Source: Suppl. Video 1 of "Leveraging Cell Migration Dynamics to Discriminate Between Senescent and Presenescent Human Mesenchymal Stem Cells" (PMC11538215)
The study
The authors use a microfluidic device to compare how individual human cells (dermal fibroblasts and mesenchymal stem cells) at different culture passages behave in confined channels, and relate this to markers of proliferation, DNA damage and senescence.

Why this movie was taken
It is a representative example of a human dermal fibroblast (GM05565) at passage 15 in the asymmetric device. No fluorescent marker is mentioned; this is a label-free transmitted-light view. The PDMS channels are coated with collagen type I. Two larger parallel channels (seeding and collection) are joined by a Y-shaped microchannel: a feeder channel 20 µm wide (the stem of the Y, lower part of the frame) that splits at a bifurcation into a left branch 10 µm wide and a right branch 3 µm wide, all 10 µm high. Cells enter the Y through the feeder. No applied flow is mentioned for this movie. One frame every 30 min; the printed clock (h:min) runs from 00:00 to 08:00. Scale bar 50 µm.

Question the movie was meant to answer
What does the fibroblast do in the Y-shaped channel over time, how far does it go, and how does its shape change?

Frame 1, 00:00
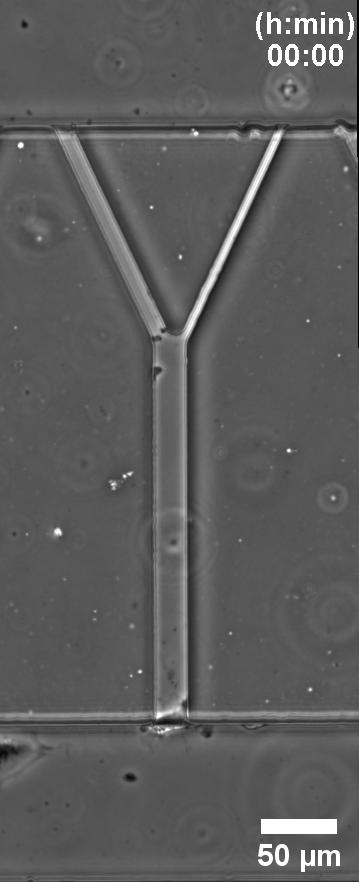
A human dermal fibroblast is starting to enter a collagen-coated channel narrower than the cell's usual spread width, and the Y ahead of it is still empty. Fibroblasts are mesenchymal crawlers. In other work, actin polymerisation pushes a protrusion forward, integrins grip collagen, and actomyosin contraction pulls up the rear, while walls on several sides align these forces along one axis. The nucleus, the largest and stiffest organelle, usually limits passage through tight spaces.

The Y poses two challenges in turn: a 20 µm feeder that should mainly guide and elongate the cell, then a choice between a 10 µm branch and a 3 µm branch that would demand strong nuclear deformation. Because this is a passage 15 cell, the study can ask whether extended culture alters that behaviour, although nothing here reports its senescence or DNA damage.

At time zero, refractile material sits at the feeder mouth, with granular texture just inside, probably the cell's body and its first advance into the stem. The nucleus cannot be distinguished. The upper feeder and both branches hold no recognisable cell; the small dark specks at the fork look more like debris. Part of another, spread cell lies in the seeding channel beside the entrance.

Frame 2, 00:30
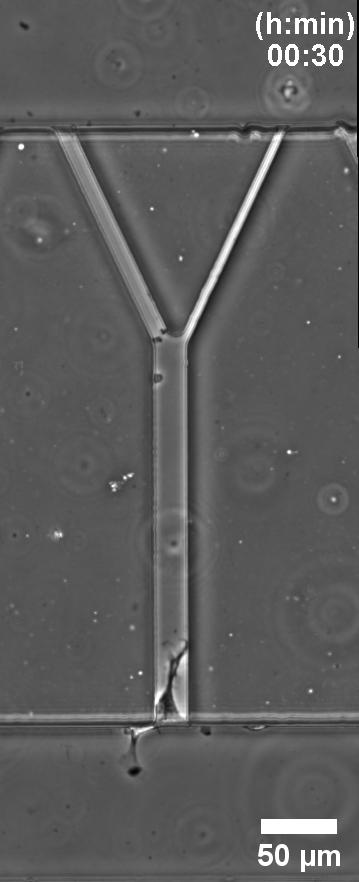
The fibroblast has committed to the feeder and polarised along it: a slender process now reaches roughly 50 µm in, ending against one side wall, with a thicker triangular body behind it just inside the mouth. The leading edge gained about 35 µm in 30 min, which is mostly elongation rather than movement of the whole cell. The body's concave flanks, stretched between wall contacts, suggest a contractile cytoskeleton pulling against a few adhesions. Actin-driven protrusion probably built the front, while the nucleus likely sits in the thick part, though it cannot be resolved.

What appears to be the rear still trails into the seeding channel, bending around the corner as a thin strand ending at a dark blob. That blob was already there at time zero and has shifted a few micrometres toward the entrance, so the cell may be tugging on a particle it has gripped. The spread neighbour has left the view, making it a less likely but possible owner of the strand.

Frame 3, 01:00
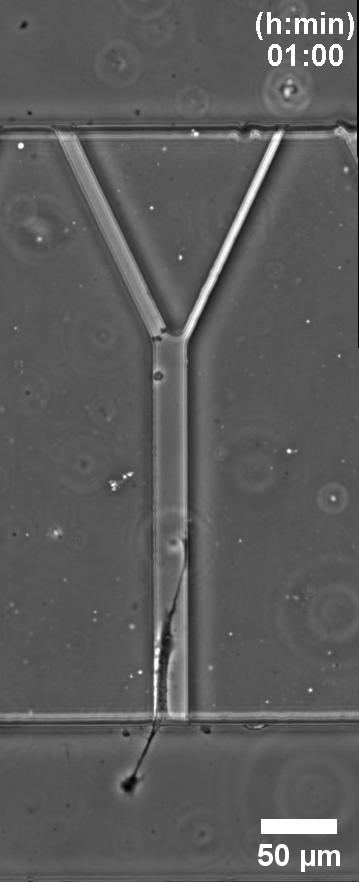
The fibroblast is now stretching along the whole lower feeder. Its leading process has extended about 70 µm in 30 minutes, twice the previous gain, and ends near the far wall about 120 µm in. The triangular body has drawn out into a spindle hugging the opposite wall, with its thickest part roughly 50 µm inside, so cell mass is following the front rather than only a protrusion growing. The nucleus probably lies in that thick part, and a 20 µm channel seems to impose little barrier. A small bright fan beside the tip may be a thin lamella, which would suit actin-driven advance.

The rear has come free of its contact beside the entrance and pulled straight, suggesting tension. Yet the terminal blob moved about 10 µm away from the mouth, which weakens my earlier idea of a particle being tugged inward. It may be a trailing adhesive end still spreading outward, making the cell about 165 µm long, with rear release lagging the front.

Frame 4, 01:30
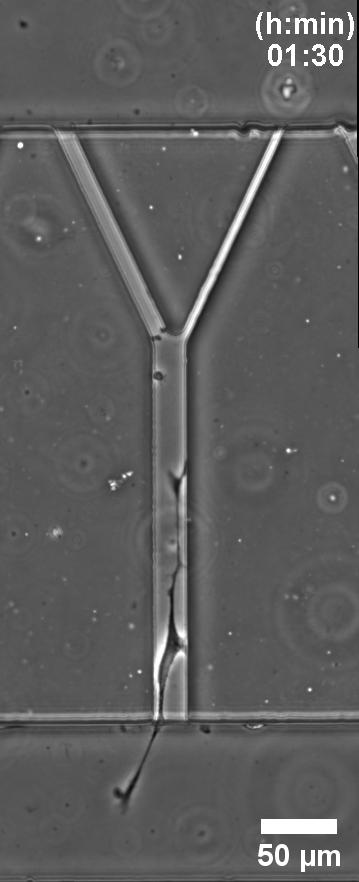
The fibroblast is being drawn out at both ends, lengthening faster than its body advances. Its leading process has gained about 40 µm, slower than the last interval, and now ends roughly 160 µm in, some 90 µm short of the fork. The tip has widened into a small forked flare touching the far wall, probably a thin lamella testing new collagen contacts.

The body has slimmed and detached along much of the near wall, bridging to the opposite wall about 50 µm in. Its thickest part has barely advanced, so the nucleus, if it lies there, is waiting behind the front. The smooth concave edges between contacts suggest actomyosin tension.

The rear has extended another 15–20 µm into the seeding channel and now has a tapered end beside a distinct round knob. A compact dark body about 6 µm across lay there before the strand reached it, so the knob is probably that particle, stuck to the tail, while the tapered end is living protrusion growing past it. The cell now spans about 225 µm, perhaps with two ends competing, so polarity may be incomplete.

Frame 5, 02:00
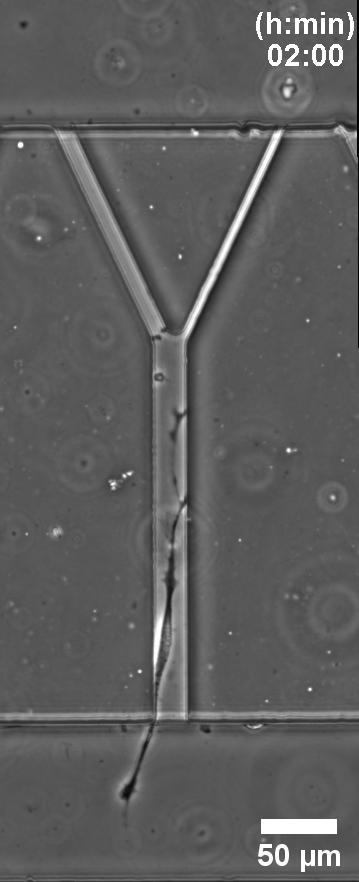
The fibroblast is now favouring its channel-side front over its rear, so polarity seems to be consolidating. The leading process has gained another 40 µm, keeping the previous pace, and its branched tip is about 50 µm short of the fork. It follows the same wall, with a new contact roughly 145 µm in.

Behind it, the broad contact that tethered the body about 50 µm in has let go, and the body has relaxed into a slim spindle. Adhesion turnover under actomyosin tension would explain this. A granular oval zone in the spindle, centred near 50 µm, may hold the nucleus and has moved up perhaps 15 µm. This suggests that last interval's thick bridge was mainly a wall adhesion, with the nucleus just behind it.

The rear has stopped extending: its end has compacted into a knob slightly nearer the mouth, with a faint thread beyond that resembles a retraction fibre. It remains anchored outside, so the cell still lengthens, to about 255 µm.

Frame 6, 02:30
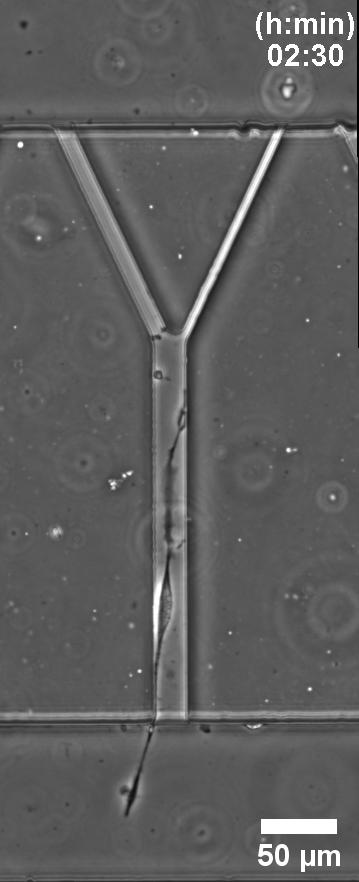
The fibroblast is now bringing its body forward while its front slows. The granular oval that probably holds the nucleus has advanced about 20 µm, to roughly 75 µm inside, leaving a thinner tail behind it. The leading tip has gained only about 10 µm and sits roughly 35 µm short of the fork, split into a small loop against the same wall.

The wall contact 145 µm in has released, and the leading process now runs straighter down the channel. Its blurred middle may have lifted out of focus. A short spur at the wall about 115 µm in could be a remnant of that contact or a new one. Release of a mid-process grip would let actomyosin tension between the front and body straighten the cell and draw the nucleus up.

The rear again tapers 10 µm farther out, with a side knob, so my "retraction fibre" was more likely a fine protrusion. The rear has not given way; the cell spans about 280 µm.

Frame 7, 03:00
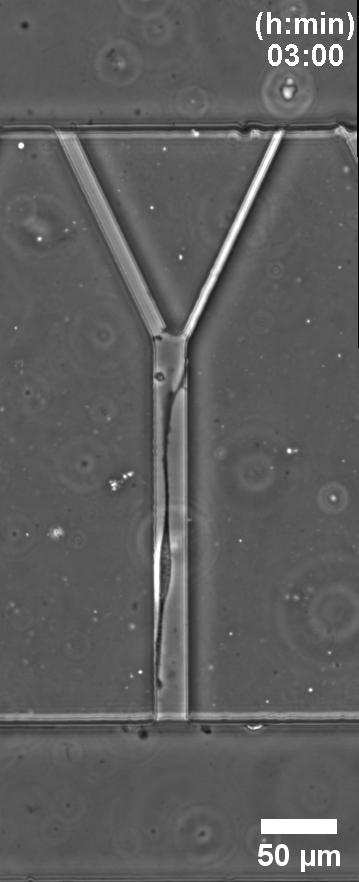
The fibroblast has let go behind and become fully channel-bound, resolving the tug between its two ends in favour of the front. The rear, anchored about 60 µm out in the seeding channel at the last frame, now ends in a small dark knob about 20 µm inside the feeder. It travelled some 85 µm in 30 minutes, while the cell shortened from about 280 to 230 µm. Such a large retraction suggests elastic recoil plus actomyosin contraction once the rear adhesions failed, although the release itself fell between frames. The tail has thickened, as expected if stretched cytoplasm was reeled in. A round dark speck now free just outside the mouth matches the particle the tail had picked up in size, so the recoiling tail probably towed it inward and dropped it.

The granular oval that probably holds the nucleus has advanced 25–30 µm, its largest step yet, to roughly 105 µm inside, consistent with lost rear drag. The front has gained about 35 µm along the wall on the 3 µm branch's side, narrowing from a broad contact to a fine tip that ends at the mouth of that branch. It touches the narrow opening first, but has not recognisably passed into it.

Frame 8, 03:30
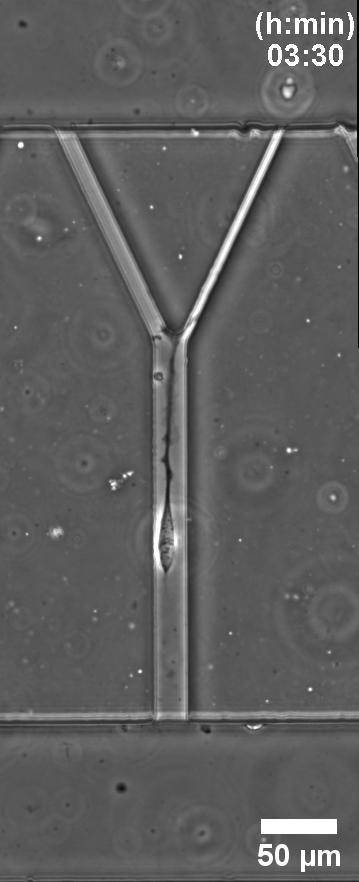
The fibroblast has finished reeling in its tail and is now testing the fork with its front, including the 3 µm branch. The leading process spreads along the tip of the dividing wall, with one arm toward the 10 µm branch mouth and another that passes clearly into the 3 µm branch, its tip about 15–20 µm inside. A fainter dot about 30 µm in may be its finest end. A thin, nucleus-free process can evidently enter a space this narrow. Its earlier contact with that side wall probably led it there, so entry need not reflect a preference.

The rear has moved another 75 µm or so, to roughly 95 µm inside the feeder, shortening the cell from about 230 to 170 µm. Because the granular oval advanced only about 15 µm, most of this was tail collapse, probably driven by actomyosin contraction after the last rear grips failed.

The recovered cytoplasm seems to have gone into the body, which has widened from about 7 to 10 µm and brightened along both edges, suggesting a thicker, less wall-bound cell. Its dark granules may be vesicles or organelles crowded around the nucleus, which remains unresolved. The nuclear challenge still lies ahead.

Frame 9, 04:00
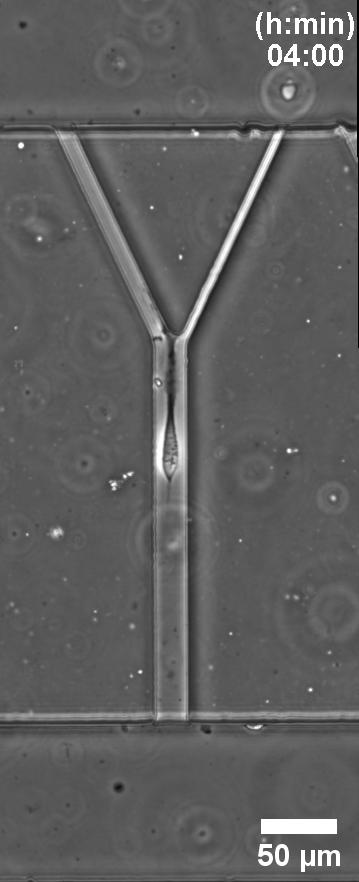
The fibroblast has now hauled its body forward while its front divides between the two branches. The granular body, which probably contains the nucleus, advanced about 60 µm to roughly 180 µm inside the feeder, by far its largest step. The rear moved by about the same amount, to near 160 µm, so this is translocation of the whole body rather than tail collapse.

At the fork, a thin process has entered the 10 µm branch and runs about 30 µm along the dividing wall. The one in the 3 µm branch is much fainter but still traceable to about 20 µm, so the cell probably holds two unequal fronts rather than having simply withdrawn one. Overall the cell shortened from about 170 to 125 µm, because the rear gained much more than the front.

The leading process in the feeder has become shorter and thicker and has lost its small swellings, as expected if cytoplasm and the body are being drawn into it. Actomyosin contraction against adhesions on both sides of the dividing wall, with the rear already free, probably drives this. A faint thread behind the pointed rear may be a retraction fibre. The body keeps its width of about 10 µm, so the feeder is not squeezing it.

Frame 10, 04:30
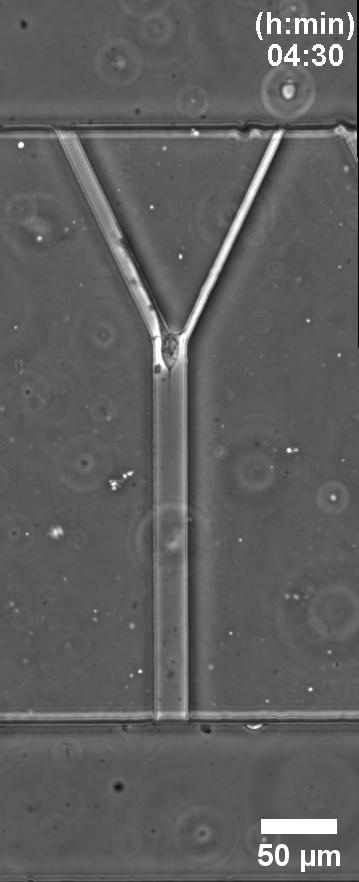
The fibroblast now favours the wider route: its process in the 10 µm branch has lengthened from about 30 to 75 µm along the dividing wall, while the one in the 3 µm branch has hardly changed. That second process remains only as a thin dark trace about 20 µm long, so the cell has a dominant front and a weak rival that has not yet let go. Darker patches along the main process may be thickenings or adhesive contacts.

The granular body, probably carrying the nucleus, advanced another 65 µm or so to the fork, matching its previous fast step, and the rear kept pace. The cell has shortened to about 95 µm, so contraction is still slightly ahead of protrusion. The fine thread behind the rear resembles a retraction fibre.

The body has shortened from about 30 to 20–25 µm, perhaps pausing between the two openings as it turns the corner. It remains about 10 µm wide, so the wider branch should demand little nuclear squeezing. Lower resistance probably favoured this route, but both branches were sampled by the front first, and one cell cannot exclude chance.

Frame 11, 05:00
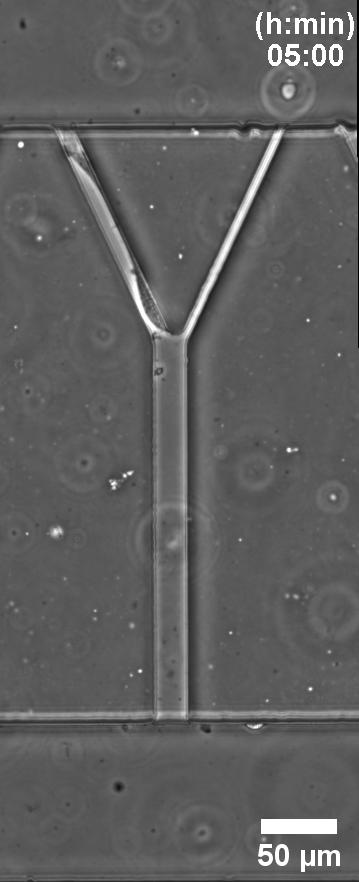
The fibroblast has committed its body to the 10 µm branch while its main front races on to the far end. The leading process has extended another 70 µm or so along the dividing wall, and now broadens across the channel close to the collection-channel exit, about 140–150 µm beyond the fork. This flare probably represents a thin lamella with fresh adhesions; emergence from the branch is not clear.

The rival process is still in the 3 µm branch, drawn out as a line of small dark spots reaching about 40 µm inside. It joins the body through a thin sheet around the tip of the dividing wall. It has therefore lengthened even as the body turned away, probably becoming a thin tether or a losing front that still protrudes.

The granular body, probably carrying the nucleus, followed by only about 30–35 µm, half its previous step; the tether may add drag, though this is a guess. The body has lengthened from 20–25 to roughly 40–45 µm and slimmed slightly along the dividing wall, so the turn probably involved modest deformation rather than a severe nuclear squeeze. The cell's main axis thus stretches from about 95 to 140–150 µm, resuming its earlier front-first mode.

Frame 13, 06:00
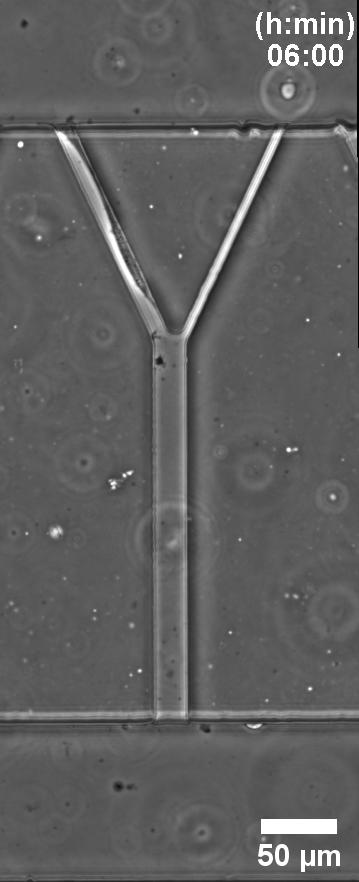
The fibroblast has now settled on one front: it has withdrawn its process from the 3 µm branch and begun to emerge from the 10 µm branch. At 05:30 little was left in the narrow branch beyond a short remnant near its mouth, and by 06:00 it is clear. With no fragment left behind, the losing process was probably reeled back into the cell. Meanwhile the front has passed the exit, showing a dark tip just outside and a thin process that turns about 10 µm along the collection-channel wall.

The granular body, probably carrying the nucleus, crept about 25–30 µm further up the branch over the hour, at a nearly steady 13–15 µm per half hour. That is far slower than its 60 µm steps in the upper feeder, so the narrower branch may add drag, or grip along the dividing wall may be strong. Pull from the narrow-branch process cannot be the whole cause, because the body stayed slow after it had gone.

The body keeps its length of about 40–45 µm and has slimmed slightly without filling the branch, which argues against a nuclear blockage. The rear has let go of the junction and tapers roughly 20 µm inside, leaving the cell near 140 µm long.

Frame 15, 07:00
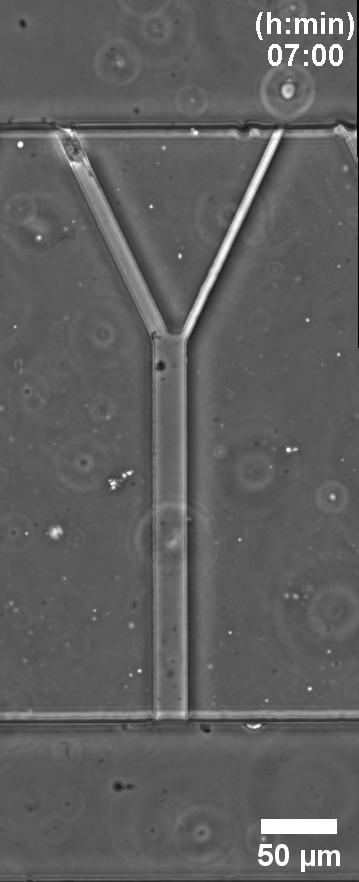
The fibroblast has broken its slow crawl and hauled its body to the mouth of the collection channel, contracting from the rear toward a front already spread outside. By 06:30 a process lay along the collection-channel wall for about 30 µm on the side away from the 3 µm branch, with a shorter spur the other way. By 07:00 the spur is gone and the longer process runs at least 35 µm, to the edge of view. The cell has again extended two arms at a corner and kept one.

The granular body, probably carrying the nucleus, advanced about 50 µm in the first half hour and 35–40 µm in the second, and now lies within 25 µm of the exit. The rear first let go of the dividing wall and became a blunt end across the branch, then followed to about 23 µm from the exit. Actomyosin contraction against the outside adhesions probably drove this once rear grips failed.

Since the branch width is unchanged, this fast step weakens my idea that its narrowness slowed the cell; wall adhesion, or a firmer grip by the emerged front, explains it better. The body has compacted to roughly 20–25 µm and now fills the branch without stalling. Small fragments along the dividing wall behind it may be retraction fibres or shed tail.

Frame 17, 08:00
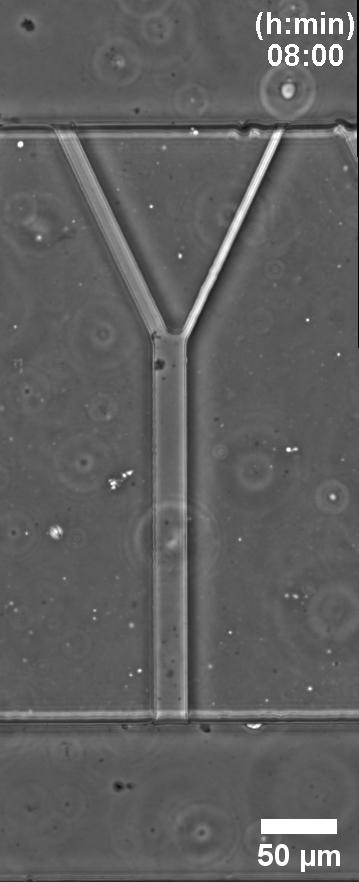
The fibroblast has completed its passage through the 10 µm branch. By 07:30 the branch was empty, and a rounded, refractile body, very probably this cell, hugged the collection-channel wall about 35 µm from the exit. It lies along the path of the process that had spread there, so that front probably gripped the wall and contraction hauled the body around the corner. This step of roughly 50–60 µm in 30 minutes matches its fastest hauls, so the exit posed no lasting nuclear barrier.

Released from confinement, the cell looks thicker and rounder, and the long process ahead of the body is no longer evident in the view. Contraction into its front would explain this, but loosened adhesion or rounding for another reason cannot be excluded. The edge of view cuts it off, and by 08:00 only a faint dark streak remains there, perhaps its trailing edge, so its later shape is unknown. The fragments behind the body vanished with it, favouring attached tail over shed material.

The cell crossed about 400 µm within 7.5 hours by alternating extension with rear release and contraction. Its front sampled the 3 µm branch with a thin process and withdrew it; its body never entered, leaving severe nuclear squeezing untested.

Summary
The fibroblast moved as a mesenchymal crawler: its front extended and gripped the collagen-coated walls, the rear let go, and contraction, probably actomyosin-driven, brought the body forward. At 00:00 it was probably starting to enter the feeder. From 00:30 to 02:30 it stretched at both ends, reaching about 280 µm while its rear still extended into the seeding channel. By 03:00 the rear had retracted into the feeder and the front tip touched the mouth of the 3 µm branch. By 03:30 the tail had collapsed toward a compact body and a thin process had entered the 3 µm branch. By 04:00 a second process was in the 10 µm branch; it grew to about 75 µm at 04:30, as the body reached the fork in steps of 60–65 µm per half hour. By 05:00 that front was near the far exit, while a fine trace still reached about 40 µm into the 3 µm branch; this was nearly gone at 05:30 and absent at 06:00. The front had turned onto the collection-channel wall by 06:00. The body crept until then, sped up, and neared the exit at 07:00. By 07:30 the branch was empty, with a rounded body, very probably this cell, just outside.

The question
The fibroblast travelled the full feeder (about 250 µm) and the 10 µm branch (about 150 µm), roughly 400 µm in under 7.5 hours. It probed the 3 µm branch with a thin process for at least 1.5 hours, but its body never entered. Its shape went from a long, thin spindle (01:30, 02:30) to a compact body behind a thin process (03:30), shortened from about 170 µm (03:30) to 95 µm (04:30), stretched to 140–150 µm inside the branch (05:00), then compacted and rounded at exit (07:00–07:30). The movie answers clearly for path and distance, and partly for shape: the finest tips are faint, the nucleus was unresolved, and the cell left the view. One cell cannot show an effect of passage number or a general branch preference.

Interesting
First, the fibroblast extended outward into the seeding channel until 02:30, with a small particle apparently stuck to its tail, and its body moved faster after that end let go. Delayed polarity or rear adhesion may therefore limit entry speed. The sequence is clear but the cause is uncertain; imaging labelled paxillin every minute while cutting or drug-weakening the rear would test it.

Second, the cell held unequal fronts in both branches, entering the narrow one first, and withdrew the narrow one only after its body had turned into the wide one. In neutrophil-like cells at symmetric forks, the losing front also keeps advancing until late and then retracts fully (PMC10150694). Here the geometry is unequal, so body or nuclear resistance could decide which front wins. In the study's companion movie of a non-migratory fibroblast, what look like processes reach far into the 3 µm branch while the body stays in the feeder, so front entry alone does not carry the body through. Confidence is high that the front probed both branches and low for the cause; a nuclear label, F-actin imaging and mirrored or equal-width branches in many cells would test it.

Third, the body slowed in the 10 µm branch, then sped up after the rear left the dividing wall and the front spread outside, although the width was unchanged. Adhesion may have set the speed more than confinement. Confidence is moderate; varying collagen density and measuring wall traction would separate the two.

